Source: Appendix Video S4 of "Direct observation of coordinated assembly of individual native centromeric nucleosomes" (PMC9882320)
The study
The authors attach individual budding yeast centromere DNAs to a coverslip, add whole-cell yeast extract containing fluorescently tagged kinetochore proteins, and watch the proteins on single DNAs by TIRF microscopy. Cse4 is the yeast CENP-A, the centromeric histone H3 variant.

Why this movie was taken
To compare 250 bp CEN3 DNA tethered at one end with the same length tethered at both ends, which should limit its ability to wrap around histones. Top row: single-tethered; bottom row: double-tethered. Left: Ndc10-mCherry (568 nm), a CBF3 subunit used to mark the DNA position because the double-tethered DNA carries no dye. Right: Cse4-GFP (488 nm). Frames are greyscale, one every 5 s; the printed clock (min:sec) runs from 00:00 to 33:15. Scale bar 3 µm.

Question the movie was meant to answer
Does tethering both ends of the DNA affect whether, and for how long, Cse4 is seen at the marked DNA?

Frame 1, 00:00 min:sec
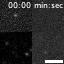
Each Ndc10-mCherry spot probably reports CBF3 sitting on a single 250 bp CEN3 DNA held to the coverslip. CBF3 contains an Ndc10 dimer, and from other work it recognises CDEIII, bends the centromeric DNA, and helps the chaperone Scm3 (HJURP) deliver Cse4-H4. A stable Cse4 nucleosome then requires the DNA to wrap around the histone core. A DNA with one free end can do this by drawing that end in, whereas one held at both ends has little slack. The experiment therefore asks whether Cse4 can still arrive without full wrapping, and whether it can stay. Ndc10 binding should need less wrapping freedom, so it serves as the position marker.

At the start, Ndc10 already occupies DNA in both conditions: one clear spot on the single-tethered surface, and two clear spots plus fainter ones on the double-tethered surface. None of the clear Ndc10 spots has a distinct Cse4-GFP partner, so these centromeres carry the CBF3 subunit without detectable Cse4. One weak Cse4 signal on the double-tethered surface lies near a faint Ndc10 spot; it could be a brief encounter or nonspecific sticking, and a single frame cannot separate these. Display contrast differs between the rows, so their Ndc10 brightness cannot be compared directly.

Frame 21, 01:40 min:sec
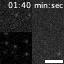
Cse4 reaches a double-tethered centromere during this interval, so holding both DNA ends does not prevent its arrival. The lower right-hand Ndc10-marked DNA gains Cse4-GFP by about 00:10 and still carries it at 01:40. An association of a minute and a half is longer than a chance collision. Cse4-H4 is probably being held by CBF3-bound Scm3, or has only partly engaged the DNA; GFP cannot tell these from a wrapped nucleosome.

The weak Cse4 signal from the first frame also persists, beside a faint Ndc10 site just below the centre, and is weaker but still detectable around 01:40. This makes a purely momentary encounter less likely.

Ndc10 binds the DNA at the centre of the double-tethered field by 00:50 and stays, without Cse4, so CBF3 alone does not ensure delivery. The double-tethered Ndc10 image is renewed only every 25 s, so the order of faster events there cannot be read.

The single-tethered DNA seems to receive Cse4 briefly too: a very faint GFP signal coincides with Ndc10 from about 00:05 to 01:05, then disappears. Ndc10 dims soon afterwards, through loss, bleaching or fluctuation. So few molecules say nothing yet about relative rates.

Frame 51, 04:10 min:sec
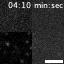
Cse4 weakens in steps at the lower right-hand double-tethered centromere but has not yet left. Its GFP signal is strong until about 03:00, falls to roughly half or less by 03:10-03:40, nearly vanishes at 03:50 and is back at the lower level by 04:00-04:10. Loss or bleaching of one of two labelled Cse4 copies would look like this. Ndc10 is not visible there in the images taken at 02:05 and 02:30, just when Cse4 is bright, and returns by 02:55. Cse4 can therefore sit on this DNA without visible Ndc10, either because CBF3 left or because its mCherry went dark.

A second double-tethered centromere, at the upper left, receives Cse4 from about 01:55 to 02:40, shortly after Ndc10 appears there at 01:40 and while Ndc10 is still bound. The weak Cse4 just below the centre ends at about 02:45. Delivery followed by loss is thus seen at more than one site.

CBF3 also exchanges: the central Ndc10 weakens from 03:20 without fully disappearing, its left-hand neighbour brightens, and a spot appears near the lower edge by 03:45.

The single-tethered DNA keeps a dim, fluctuating Ndc10 signal and has no detectable Cse4, so the conditions cannot yet be compared.

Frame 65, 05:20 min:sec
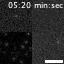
Cse4 leaves one double-tethered centromere and arrives at another, which supports delivery without secure retention. At the lower right-hand site the faint remaining Cse4-GFP is last seen at about 04:25, ending an association of a little over four minutes, while Ndc10 is still there in the image taken at 04:35. The DNA and its CBF3 marker are therefore probably intact, so Cse4-H4 was released or its last GFP bleached.

Cse4 appears at the upper right-hand site at about 04:30 and is still present at 05:20. Its single-frame dips, as at 05:10, look like noise around one faint molecule more than separate visits. Ndc10 has been bound there since 01:40, so CBF3 waited about three minutes before this clear delivery. CBF3-bound Scm3 probably brings Cse4-H4 to DNA that cannot wrap enough to lock it in, though GFP does not show the wrapping state.

Ndc10 keeps turning over: a spot near the centre-right appears by 04:35 and remains, others are clear near the lower edge by 05:00, and the left-hand spot dims. None has a distinct Cse4 partner, so Ndc10 alone does not ensure delivery.

On the single-tethered DNA, Ndc10 fluctuates and Cse4 is still undetectable. Retention therefore cannot yet be compared.

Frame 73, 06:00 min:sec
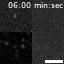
Cse4 leaves the upper right-hand double-tethered centromere at about 05:40, ending one visit of roughly 70 s. Whether CBF3 or Cse4 went first is not resolved: Ndc10 is present in the image taken at 05:25 and absent in the next, at 05:50. Joint loss would fit Cse4-H4 departing with CBF3 and Scm3 from DNA that never wrapped, but a single GFP near the detection limit could also bleach.

As Ndc10 is lost from that site, a new Ndc10 signal appears about 0.6 micrometres away. A 250 bp DNA is only about 85 nm long and the neighbouring spots stay put, so this is probably unbinding plus binding at another site, not movement along one DNA. The Ndc10 spots near the lower edge also fade.

On the single-tethered DNA, Ndc10 fluctuates but persists to 06:00. CBF3 probably remains bound there, yet no Cse4 has been detectable since about 01:05, so retention cannot be compared.

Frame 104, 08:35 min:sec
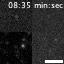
Cse4 arrives at the single-tethered centromere at about 07:00 and is still there at 08:35, by far its longest stay on this DNA so far. The GFP signal is very faint in any one frame but clear when several are averaged, and it sits exactly on the Ndc10 position. Ndc10 is at its weakest around 07:00-07:20 and recovers only afterwards. Delivery presumably still needs CBF3, so a dark or exchanging Ndc10 is likely, but the recovery after Cse4 arrives would also fit CBF3 binding more firmly to DNA that has begun to wrap.

Double-tethered DNA continues to receive Cse4. GFP sits at the upper left site from about 06:10 to 08:15. Ndc10 was bound there earlier, is nearly absent at 06:15-06:40 and returns weakly from 07:05, so this is probably the same centromere visited before. At about 08:30 Cse4 reaches the upper right-hand site to which Ndc10 had bound by 05:50, about 0.6 micrometres from the one visited at 04:30-05:40. Ndc10 there is absent from 07:05 to 07:55 and back at 08:20, just before Cse4, consistent with CBF3 binding first. Cse4 is also appearing at the lower central Ndc10 site.

The centre-right Ndc10 brightens sharply by 07:55 without Cse4, so more CBF3 signal does not ensure delivery.

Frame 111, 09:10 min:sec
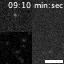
Cse4 now sits on DNA in both conditions at once: it stays on the single-tethered centromere, while two double-tethered centromeres hold it together. On the single-tethered DNA the faint Cse4-GFP signal continues, weaker by 09:10, as Ndc10 strengthens. CBF3 is therefore more clearly present again about two minutes after Cse4 arrived, which fits a complex that is being retained.

On the double-tethered surface, Cse4 remains at the newly occupied upper right-hand site, faint in some frames, and has become clear at the lower central Ndc10 site. Ndc10 is present at both. CBF3 there probably holds Cse4-H4 through Scm3, or the DNA is only partly wrapped; GFP cannot distinguish these. The two visits began within seconds of each other, but nothing else suggests that the sites are linked.

The centre-right Ndc10 drops by about half between the images taken at 08:20 and 08:45, consistent with one Ndc10 leaving or bleaching. Several Ndc10 spots are dimmer at 09:10 while the lower central one is not, so a shared focus change explains this only in part.

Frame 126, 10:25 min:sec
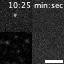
Cse4 again fails to stay at the double-tethered centromeres, while it remains on the single-tethered one. Both double-tethered visits end at about 09:40, the upper right-hand one after roughly 75 s and the lower central one after slightly longer. Ndc10 is still present at both sites in the next image, at 10:00, so Cse4 loss does not require CBF3 to leave first. This fits Cse4-H4 being released before the DNA wraps securely, though bleaching of a single GFP would look the same.

By 10:25 Ndc10 has left that upper right-hand site and the centre-right one below it, and marks instead the neighbouring upper right-hand position visited at 04:30-05:40, again suggesting separate binding sites.

On the single-tethered DNA, Ndc10 about doubles between 09:50 and 10:00 and stays bright, possibly because a second labelled Ndc10 of the dimer became visible or another CBF3 joined. Cse4-GFP does not rise with it but stays faint and detectable throughout, now more than three minutes after arrival. Further Ndc10 thus joins a centromere that already holds Cse4.

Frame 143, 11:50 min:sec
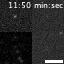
The single-tethered centromere gains Cse4 signal: the faint GFP present since about 07:00 roughly doubles from about 10:40 and stays at the higher level through 11:50. A second Cse4 joining the first would give such a rise, as expected if Cse4-H4 is being built into a nucleosome with two Cse4 copies. Ndc10, which rose earlier at 10:00, does not brighten in step, so focus is a less likely cause. The association is now nearly five minutes, longer than any double-tethered visit so far (just over four).

On the double-tethered surface, Cse4 makes a visit of only about 15 s to the lower central Ndc10 site at 10:55, with Ndc10 still there afterwards: another delivery that is not held. Ndc10 leaves the left-hand site by 10:50.

At 11:50 Cse4 is starting to appear at the DNA in the centre of the double-tethered field, which had carried Ndc10 repeatedly without clear Cse4 until now; Ndc10 is weak there. Another GFP spot, near the upper right edge since 11:35, lies where Ndc10 was bound from 04:10 to 09:10 but has no Ndc10 partner now. It could be Cse4 on a centromere whose Ndc10 is dark or gone, or nonspecific sticking.

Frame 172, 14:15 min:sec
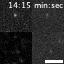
The single-tethered centromere retains Cse4, as expected if its free end can be drawn in to wrap the histone core. Cse4-GFP stays on the Ndc10 spot without a detectable break and strengthens to its brightest level so far at 14:15, more than seven minutes after arrival. Ndc10 also persists, so CBF3-bound Scm3 holding Cse4-H4 remains possible, and other work shows that Scm3 and Okp1/Ame1 help stabilise Cse4 after it arrives [PMC11876619].

Double-tethered DNA still receives Cse4, at several sites. The central DNA keeps it only until about 12:30, a visit of roughly 45 s, with weak or no Ndc10. GFP then appears at the left-hand site (12:45-13:30), and from about 12:50 at both the lower central and an upper right-hand site, where it is still present at 14:15. The lower central site has Ndc10 in most images but not at 13:20. The left and upper right-hand sites were occupied by Ndc10 earlier but now show little or none, so CBF3 may have left or its mCherry may be dark. That GFP returns to former Ndc10 sites makes chance sticking less likely there. The spot near the upper right edge is gone by 12:30.

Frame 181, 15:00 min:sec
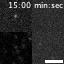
The single-tethered centromere loses part of its Cse4 signal but not all of it. Cse4-GFP falls from its peak at about 14:15 to about a third by 14:55 and then holds at this lower level, still exactly on the Ndc10 spot. Loss or bleaching of one labelled Cse4 while another remains would give such a drop, whereas complete release of the nucleosome would not. Ndc10 stays bright, so the DNA and its CBF3 marker are in place. Cse4 has now been present for about eight minutes.

On the double-tethered surface, Cse4 disappears from both the lower central and the upper right-hand site at about 14:30, after roughly 100 s at each. Ndc10 remains at the lower central site in the image taken at 14:35, so this delivery too was not held although CBF3 stayed. GFP meanwhile returns to the left-hand site at about 14:25 and is still there at 15:00. Ndc10 was bound at that site for most of the first eleven minutes but is at most faint now, so Cse4 on a centromere with little visible CBF3 and nonspecific sticking both remain possible.

Ndc10 continues to turn over, fading near the lower edge and appearing at several other sites by 15:00.

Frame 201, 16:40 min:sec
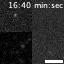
The single-tethered centromere keeps a faint but continuous Cse4 signal. Single frames rarely show it, but over tens of seconds GFP stays on the Ndc10 position throughout, at the lower level reached by 14:55. At least one labelled Cse4 therefore probably remains, now almost ten minutes after arrival. Ndc10 dips sharply at about 15:15 and recovers by 15:35 without a matching change in Cse4, so the two proteins fluctuate independently, and bound Cse4 does not depend on steady Ndc10 signal.

On the double-tethered surface, the left-hand Cse4 leaves at about 15:40 after roughly 80 s, and no clear Cse4 remains until about 16:35, when it returns to the lower central site. Ndc10 has been there in every image since 13:45, so CBF3 stayed between deliveries and probably captured Cse4-H4 again through Scm3. Ndc10 at the centre of the field reappears from 15:00 to 15:50 without Cse4, and brightens at the centre-right by 16:40, also without a distinct Cse4. Ndc10 occupancy and Cse4 delivery thus remain loosely coupled.

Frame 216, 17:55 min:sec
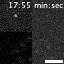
Cse4 makes another delivery to the lower central double-tethered centromere and is again lost, while the single-tethered centromere still holds a faint Cse4. The double-tethered visit lasts from about 16:35 to 17:45, some 75 s. It dims in places but shows no lasting gap, so one Cse4 near the detection limit is more likely than several arrivals. Ndc10 is present in each image including 17:55, so CBF3 outlasts Cse4, consistent with Cse4-H4 escaping from DNA that cannot wrap fully; bleaching remains possible.

As that visit ends, Cse4 appears at the DNA in the centre of the field, at about 17:55, with no visible Ndc10 at that moment. Ndc10 has occupied the same spot many times, most recently until about 16:15, so this is probably a second visit to the same centromere. A GFP spot farther left lies beside only weak Ndc10 and cannot be assigned. Ndc10 drops at the centre-right site between 16:40 and 17:05, suggesting CBF3 loss or bleaching there.

On the single-tethered DNA, Cse4 stays at its low level and Ndc10 dips near 17:30 before recovering. The GFP is beginning to strengthen at 17:55.

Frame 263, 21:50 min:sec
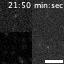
The single-tethered centromere recovers a stronger Cse4 signal without having lost it. Cse4-GFP about doubles soon after 17:55, stays high with fluctuations until about 21:10, and then falls back to the lower level. Another labelled Cse4 joining and later leaving or bleaching would fit these two levels, although one GFP can also fluctuate. Ndc10 is bound throughout, dim only in single frames near 21:50. Cse4 occupancy now approaches fifteen minutes, far beyond any double-tethered visit.

The DNA at the centre of the double-tethered field shows the contrast. Cse4 stays there until about 18:55, one minute in all, with weak Ndc10 in the image taken at 18:20. It is absent for two minutes, then returns from about 20:50 and is still present at 21:50, now without visible Ndc10. Repeated return to a spot that Ndc10 marked earlier favours a centromere over surface sticking. Cse4 also makes a half-minute visit to the centre-right Ndc10 site at about 18:25 and returns to the left-hand site at 21:15-21:55. A GFP spot at the right edge from 21:20 lies where Ndc10 was almost never seen and is probably nonspecific.

Ndc10 comes and goes at the lower central site without Cse4 and persists near the lower edge.

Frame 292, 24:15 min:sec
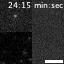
Cse4 on the single-tethered centromere dips and surges but does not clearly leave. The GFP signal nearly reaches the detection limit at 22:20-22:30, rises to one of its highest levels at 22:55-23:15, and falls back to a faint level by 24:10. Loss of one Cse4 followed within seconds by another is possible, but occupancy by a fluctuating complex is simpler. Ndc10 is also low at about 22:30 and strongest near 23:25-23:50, after the Cse4 surge has passed. The changes are thus only partly shared, and focus alone does not explain them. Even at its weakest here the DNA keeps its CBF3 marker.

On the double-tethered surface, Cse4 leaves the central DNA at about 22:20, after roughly 90 s, with no visible Ndc10 during this visit. GFP then appears at an upper right-hand site from about 22:35 to 23:40. Ndc10 is not distinct there now but marked this site earlier, and Cse4 visited it at 04:30-05:40 and 12:55-14:30. Either CBF3 has left a DNA that still captures Cse4, or its mCherry is dark. The spot at the right edge is gone by 22:45.

Ndc10 spots dim together in the image taken at 23:45 and several reappear by 24:10, which suggests focus more than simultaneous unbinding.

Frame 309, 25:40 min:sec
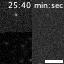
The single-tethered centromere still holds Cse4, faint at first and stronger toward 25:40. Over tens of seconds Cse4-GFP never drops to background here, and it rises from about 25:25, so the signal at 25:40 is a continuation of earlier occupancy and not a new arrival after an empty period. Ndc10 fluctuates but remains. Persistence of both proteins for more than eighteen minutes fits a DNA whose free end lets it wrap, although GFP does not report wrapping directly and repeated fast exchange of Cse4 could look the same.

On the double-tethered surface, CBF3 turns over without visible Cse4 delivery. Ndc10 fades from the upper right-hand edge by 25:00 and from the lower right-hand site by 25:25. It is present at the centre-right from 24:35 and appears at the left-hand site by 25:25. Staggered gains and losses favour separate binding events over one focus change, although bleaching could explain some losses. None of these sites shows a distinct Cse4 partner, so Ndc10 binding alone still does not ensure delivery.

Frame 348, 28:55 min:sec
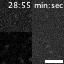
The single-tethered centromere keeps its Cse4 even as its CBF3 marker fades. Cse4-GFP is continuously detectable, fairly strong until about 27:45 and then somewhat weaker. Ndc10 falls by more than half after about 27:55 and stays low through 28:55. Cse4 therefore does not need strong Ndc10 signal to remain. This would fit a nucleosome that holds itself on the DNA while CBF3 exchanges or its mCherry bleaches. A second Ndc10 spot near the right edge of the single-tethered field has no distinct Cse4 partner.

On the double-tethered surface, the central DNA receives Cse4 again from about 28:00, still present at 28:55 but weakening. Ndc10 is not visible there, but this is the position where Ndc10 was bound repeatedly earlier and where Cse4 has now visited four times, so a centromere is more likely than random sticking. From about 28:50 Cse4 also appears at the lower central site, likewise without Ndc10 at that moment.

Ndc10 leaves the left-hand site by 25:50 and the centre-right by 26:15, is bound at an upper site at 27:05-27:30 and at a lower left one at 28:20. These sites show no Cse4, so delivery and visible CBF3 remain poorly matched on this surface.

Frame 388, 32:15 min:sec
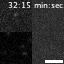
The single-tethered centromere loses detectable Cse4 at about 31:45, ending nearly twenty-five minutes of essentially continuous occupancy. Until then a faint Cse4-GFP stays on the DNA, close to the detection limit at times, for example near 31:10. Ndc10 is dim but present and does not fall when Cse4 goes. The DNA therefore remains available, and either Cse4 left or its last GFP bleached after hundreds of exposures.

On the double-tethered surface, Cse4 leaves the central DNA at about 29:10 after roughly 70 s. At the lower central site it stays from 28:50 to about 31:35 and then fades to the detection limit, still faintly visible at 32:05. Ndc10 marks that site only in the image taken at 29:35 during this stay. This is one of the longest double-tethered associations, so limited wrapping does not always mean release within a minute or two, although with so little Ndc10 the assignment is less secure than for marked visits.

Ndc10 keeps exchanging among sites: it is seen at the upper right-hand edge from about 30:00, persists on the left until 31:40 and marks two right-hand sites in the image taken at 32:05, none with a distinct Cse4 partner.

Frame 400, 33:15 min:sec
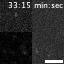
The movie ends with Cse4 no longer securely detectable on the single-tethered centromere, although CBF3 still marks it. Only a doubtful trace of GFP recurs until about 32:50, while Ndc10 strengthens at 32:25-32:35 and remains at 33:15. Bound Ndc10 therefore outlasts the visible Cse4 here too.

Double-tethered DNA may be receiving one last Cse4: a weak GFP signal at 32:55-33:15 coincides with a left-hand Ndc10 site occupied in the images taken at 32:30 and 32:55, though its persistence cannot be tested. Another faint Cse4 signal remains at the lower central site, without Ndc10. Ndc10 also makes a short visit near the lower edge, seen only in the image taken at 32:30, and the upper of the two right-hand sites fades by 32:55 while the lower remains.

Overall, double tethering did not prevent Cse4 arrival, but it went with shorter stays. The DNA at the centre of the double-tethered field received Cse4 four times, for about 45 to 95 s each, and the longest stays at other sites there were around three to four and a half minutes. The single-tethered DNA held Cse4 for nearly twenty-five minutes. That fits a need for freedom to wrap, although one single-tethered DNA, faint GFP and bleaching keep this an example and not a measured rate.

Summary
CBF3, marked by Ndc10, binds single CEN3 DNAs. From other work, it helps the chaperone Scm3 deliver Cse4-H4, which DNA must wrap to form a secure nucleosome. Ndc10 is present in both conditions at 00:00, without a distinct Cse4 partner at the clear spots. On the single-tethered DNA, Cse4 makes a faint visit in the first minute, arrives again at about 07:00 and stays until about 31:45. Its GFP changes between a lower and a higher level (high at about 10:40-14:20 and 18:00-21:10) but, averaged over tens of seconds, does not fall to background. Ndc10 recurs there throughout.

On double-tethered DNA, Cse4 arrives many times at several sites and leaves again. At the centre of the field it visits at 11:50-12:30, 17:55-18:55, 20:50-22:20 and 28:00-29:10. Other visits last from about 15 s to two minutes or so, with a few longer: just over four minutes at the lower right-hand site (00:10-04:25), and from 28:50 to 31:35, then faintly, at the lower central site. Ndc10 sometimes outlasts Cse4 and is sometimes not visible during a visit. GFP does not reveal whether any DNA was wrapped.

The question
Yes, as an example. Double tethering does not stop Cse4 from arriving: it colocalises with Ndc10 at 08:35 and 14:15. It goes with much shorter stays, about one to one and a half minutes at the central DNA and at most four or five minutes elsewhere, against nearly twenty-five minutes on the single-tethered DNA (faint but continuous at 15:00 and 24:15, gone by 33:15). The gap is too large for bleaching alone, since GFP on the single-tethered DNA survives many more exposures. Limits: one single-tethered DNA, GFP near the detection limit, so that quick exchange of Cse4 cannot be excluded, Ndc10 on the double-tethered surface imaged only every 25 s, and no dye marking that DNA. Many DNAs per condition are needed for rates. In other work on CEN DNA in extract, median Cse4 stays were about two minutes (113 s without and 147 s with Ame1) [PMC11876619], so most arrivals are short even without a second tether, and it is long retention that seems to need free wrapping.

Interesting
1. Cse4 on the single-tethered DNA switches between a lower level and one about twice as high (up at 10:40, down by 14:55, up after 17:55, down after 21:10), while Ndc10 follows poorly. One versus two labelled Cse4 copies could explain this, with one copy replaced while the other stays. Moderate confidence in the levels, low in the cause. Test: count bleaching steps and use two differently tagged Cse4 forms.

2. Cse4 and visible Ndc10 are often separate. Cse4 reaches the single-tethered DNA at 07:00 when Ndc10 is weakest, and visits the central double-tethered site at 28:00-29:10 with no visible Ndc10, although Ndc10 had marked that site often before. CBF3 may leave once Cse4 is in place, or its mCherry may be dark. Surface sticking is less likely where GFP returns to former Ndc10 sites. Moderate confidence in the pattern. Test: dye-mark both DNAs, label a second CBF3 subunit and use CDEIII-mutant DNA.

3. At the central double-tethered DNA, Ndc10 is common in the first twelve minutes and rare later, whereas clear Cse4 visits begin only at 11:50. Waiting CBF3 may not be the limiting step; supply of Cse4-Scm3 or slow changes in the extract could be. Low confidence: one DNA, and mCherry bleaches. Test: vary Scm3 level and time after adding extract.

